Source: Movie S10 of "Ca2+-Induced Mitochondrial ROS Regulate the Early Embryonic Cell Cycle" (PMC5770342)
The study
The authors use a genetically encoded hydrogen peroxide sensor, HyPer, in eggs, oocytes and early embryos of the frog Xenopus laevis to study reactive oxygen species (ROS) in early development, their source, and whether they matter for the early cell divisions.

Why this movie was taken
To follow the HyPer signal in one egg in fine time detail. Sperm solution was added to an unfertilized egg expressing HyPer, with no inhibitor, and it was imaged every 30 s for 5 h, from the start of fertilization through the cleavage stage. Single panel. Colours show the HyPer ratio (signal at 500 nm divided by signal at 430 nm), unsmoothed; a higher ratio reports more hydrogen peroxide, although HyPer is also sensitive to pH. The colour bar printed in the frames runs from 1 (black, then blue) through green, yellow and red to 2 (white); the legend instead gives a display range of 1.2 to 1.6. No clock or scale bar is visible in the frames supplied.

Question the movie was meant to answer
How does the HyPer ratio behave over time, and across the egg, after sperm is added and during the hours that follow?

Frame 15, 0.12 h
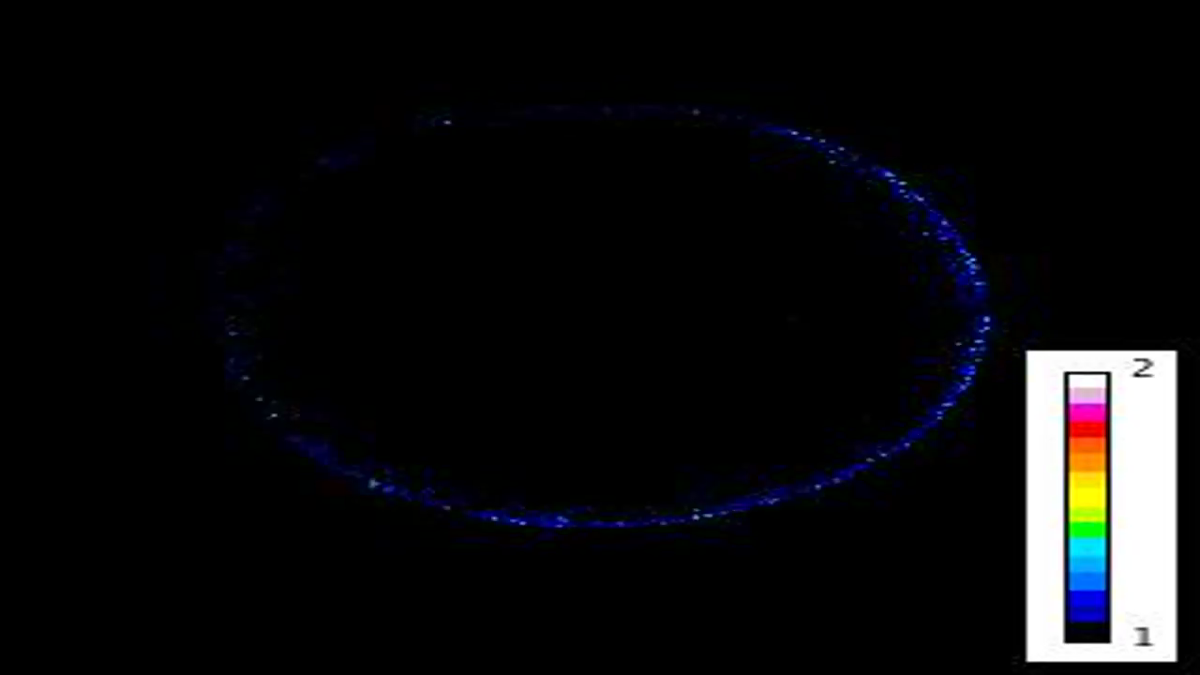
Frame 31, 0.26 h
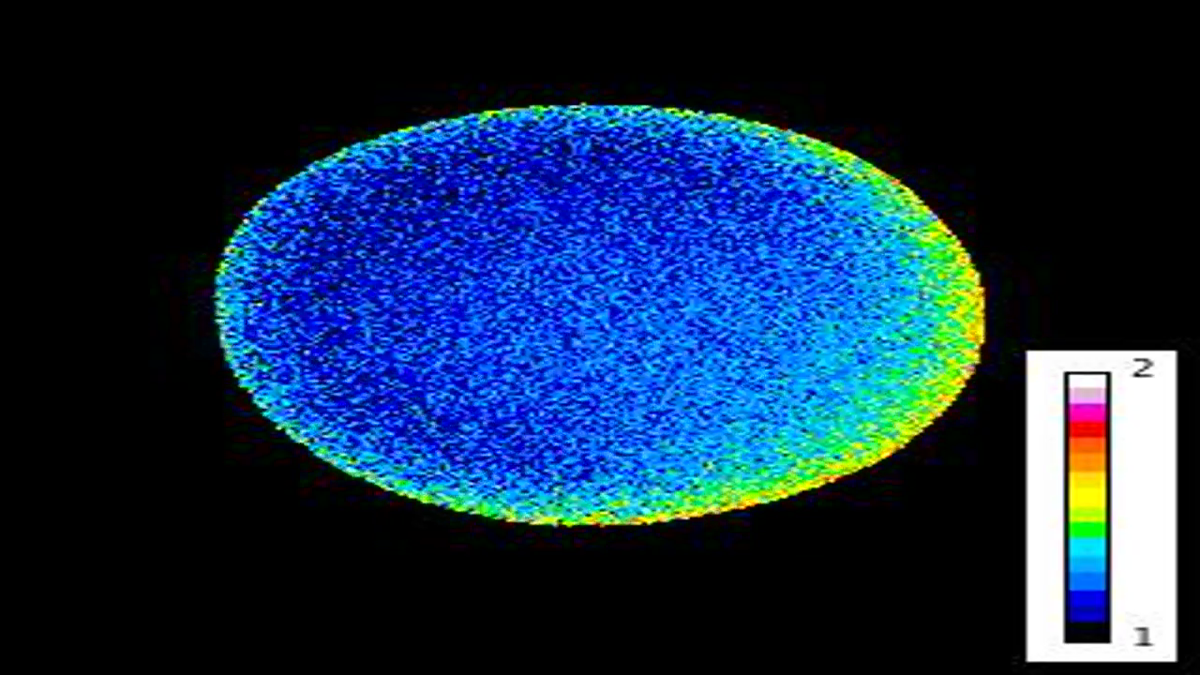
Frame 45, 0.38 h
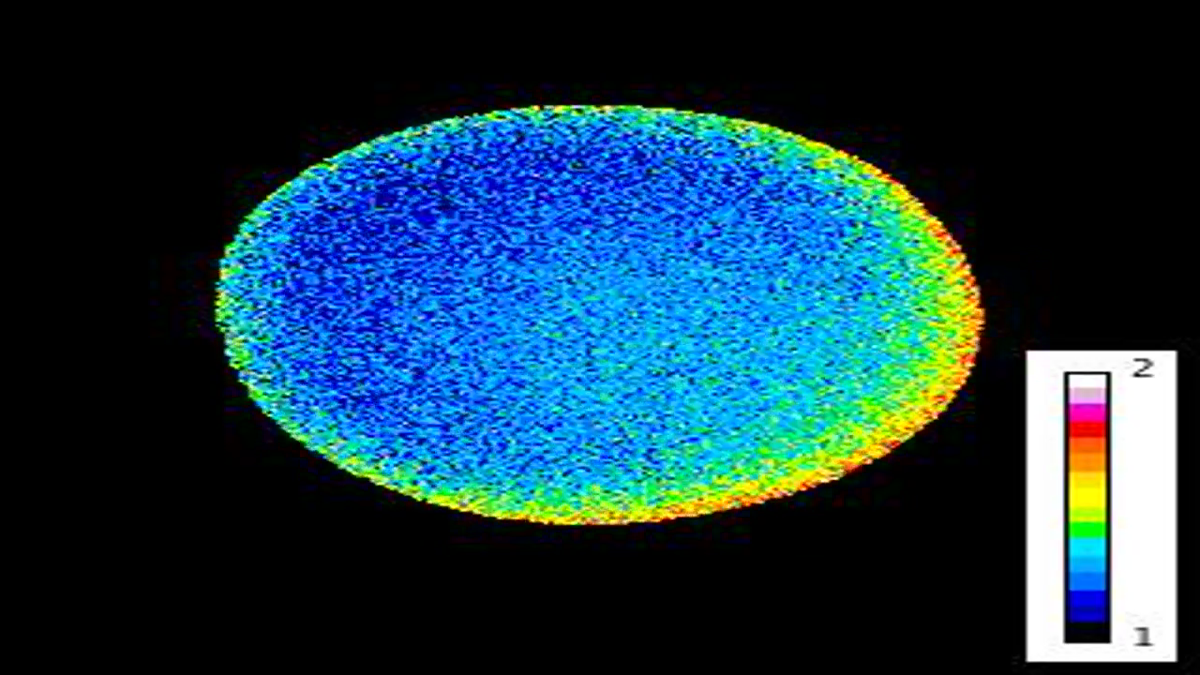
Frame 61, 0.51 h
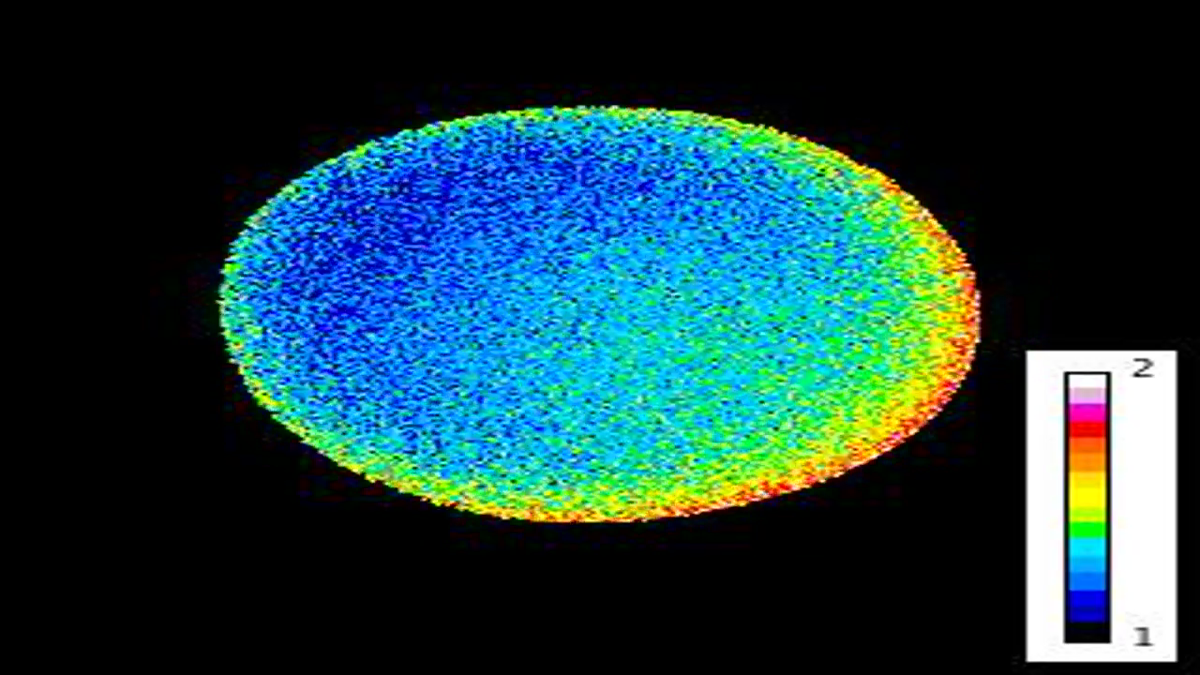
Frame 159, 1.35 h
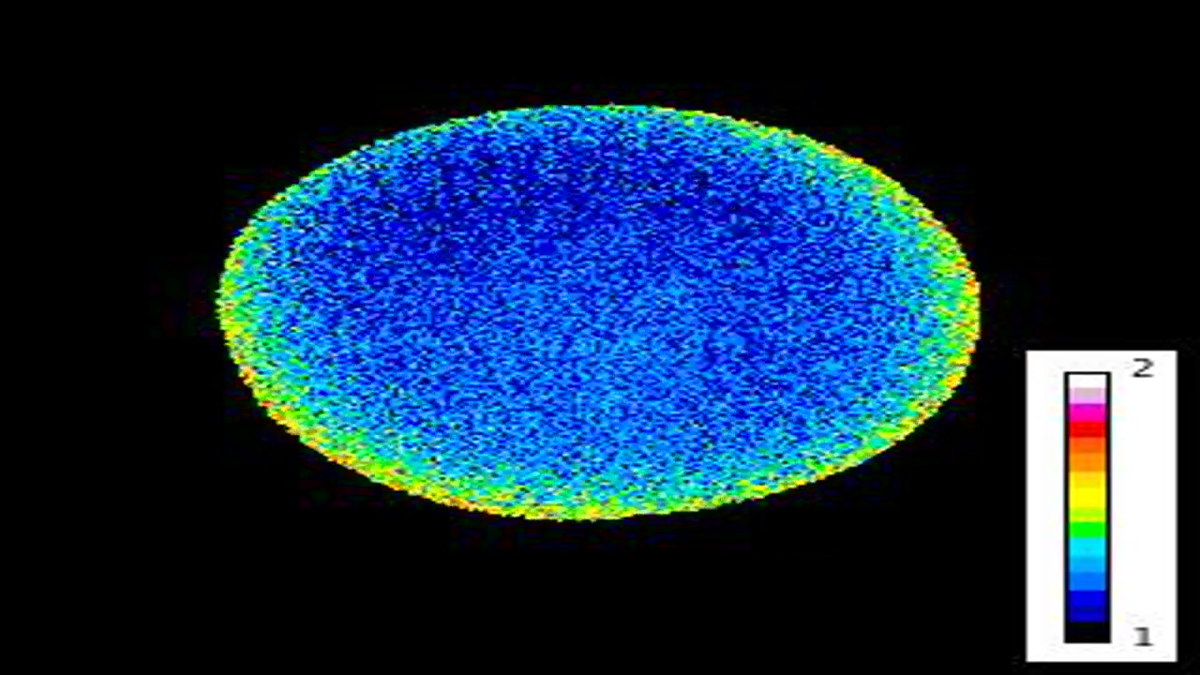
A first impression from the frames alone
A half-hour HyPer rhythm may already be running inside the long first cell cycle, before any cleavage. Seen: the decline before first cleavage is not smooth. The kymograph margin is high around 0.4-0.65 h, lower by about 0.8-0.95 h, high again just after 1.0 h, lower near 1.25-1.4 h, then high near 1.5 h. The 1.14 h frame has a higher centre and margin than 1.28 h. The notes put a slight central bump near 1.04 h. Later central peaks come at 1.58, 2.12, 2.66, 3.18, 3.70, 4.23 and 4.77 h, about 0.53 h apart. Stepping back from 1.58 h predicts peaks near 1.04 and 0.5 h, which match the bump and the end of the fertilization rise. Known: the first Xenopus cycle is long (roughly 75-90 min) and the next ones are about 30 min. Inference: a redox or pH oscillator with its own half-hour period might start at activation and run inside the long first cycle, with the Cdk1 clock locking to it or sharing its period later. If so, simple Cdk1 drive would not explain the first swings. The bump is small and coincides with a change in egg outline, so it could be coincidence or an optical effect.

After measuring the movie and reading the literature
No half-hour rhythm shown before first cleavage
In the two frog eggs followed from fertilization, the peroxide-sensor signal stays near a plateau with a small one-sided rise shortly before the first division, at a time when the egg outline and brightness also change, and no repeating half-hour rhythm is shown before cleavage.

A fertilized frog egg spends about 85 minutes in one long cell cycle, then divides about every 30 minutes (PMC3921120). The first reader thought the HyPer ratio already swings every half hour inside that first cycle.

The tests this needs most, both raw channels, a pH control and a Cdk1 readout during the first cycle, cannot be run on published material. The tests that could be run mostly went against the idea.

The bump is there. Whole-egg peaks lie at 0.54, 1.04 and 1.58 h, then about every 0.53 h, and noise does not make such a bump (0 of 2000 simulations). But its rise is 0.017, against 0.071-0.099 for the seven later ones. The centre rises by 0.004; the left side and outer rim carry it, at 0.054 and 0.035. In later beats, regions that fall then rise again. Here the dip and the bump share one pattern (r +0.60), as in a slow shift from right to left.

Something else changes then. The outline widens within some ten frames as the rim ratio climbs, and the paper's Fig. 7F shows raw 500 nm brightness sinking by about a tenth and returning at 57-64 min. A YFP embryo that does not sense peroxide has a hump near 65-70 min. A margin kymograph is exposed to such movement. Against this, the left zone, with the largest bump, hardly follows width (r 0.07).

Movie S1 is the only other testable embryo. No zone dips one period before its first-division fall, though later dips are found. It does show a late shoulder, on its right side (1.428 to 1.488), shortly before the first furrow, as its outline grows about 1.5% and brightness shifts across the egg. So a late, one-sided shoulder occurs in 2 of 2 eggs, and outline and brightness change in both. Movie S11 begins too late.

My reading is one plateau and one fall (about 90%), with a shoulder that is mainly geometric or optical (about 65%, inferred). A real local peroxide or pH change remains possible (about 25%); known cortical events end at first mitosis (PMC4227238), but no link was tested. The source plots the shoulder without comment. A rhythm from activation rests on peak spacing in one egg and a weak hint in a second.

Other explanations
1. Real local H2O2 or pH rise late in first interphase, no rhythm (about 25%). For: a late one-sided shoulder in 2 of 2 testable eggs. Against: outline and brightness change together in both; S1 panels are 8-bit display values with offsets that can bias a ratio.
2. Half-hour redox or pH oscillator from activation (about 7%). For: 0.54, 1.04, 1.58 h spacing; S1 maximum 44 frames before 185. Against: central rise 0.004, dip and bump maps correlated +0.60 instead of mirrored, no S1 dip. A pre-cleavage sinusoid fit gave amplitude 0.018 in phase, which speaks for it at face value; a quadratic taken from any flat-topped plateau leaves a similar double hump, so I give it little weight.
3. Noise: excluded for the bump's presence (0 of 2000).
4. Partial Cdk1 beat within the first cycle: not tested here. PMC3921120 describes a single long first cycle prolonged by Cdk1 Tyr15 phosphorylation.

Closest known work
PMC5770342 (opened) is nearest: the same egg and trace (Fig. 7F). What it lacks is any comment on the late first-cycle shoulder; what is left as new is only that this shoulder is one-sided and margin-weighted in 2 eggs, cause unknown.
PMC3921120 (opened, passages): first cycle about 85 min, later about 30 min, from Cdk1 Tyr15 phosphorylation. Same cycle timing; no redox measure.
PMC4227238 (opened, passages): review; a single calcium wave in Xenopus, cortical rotation ending at first mitosis with a surface contraction wave. Gives known shape and cortex changes late in the first cycle; no HyPer.
PMC5636809 (abstract only): Cdk1-guided surface contraction waves in starfish oocytes.
Eight searches returned no half-hour redox rhythm before cleavage.

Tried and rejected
Corrections: my earlier draft misread the map correlations (0.18-0.21 and 0.71 were against falls, not rises) and used peak prominences that are inflated where 1.04 h is the higher peak; both are replaced by the direct values above. The draft also called Movie S1 flat from a central box only; zones show a one-sided shoulder. A check gave no output and was redone (16, 17, 24). S11 rejected as a repeat: it drops from 3.77 to 3.58 in its first frames, runs as a shoulder into the trough at 0.35 h, and shows no readable earlier peak. Background-subtracted S1 ratios used a small corner patch and jump at frame 125, so only unsubtracted ratios are quoted.

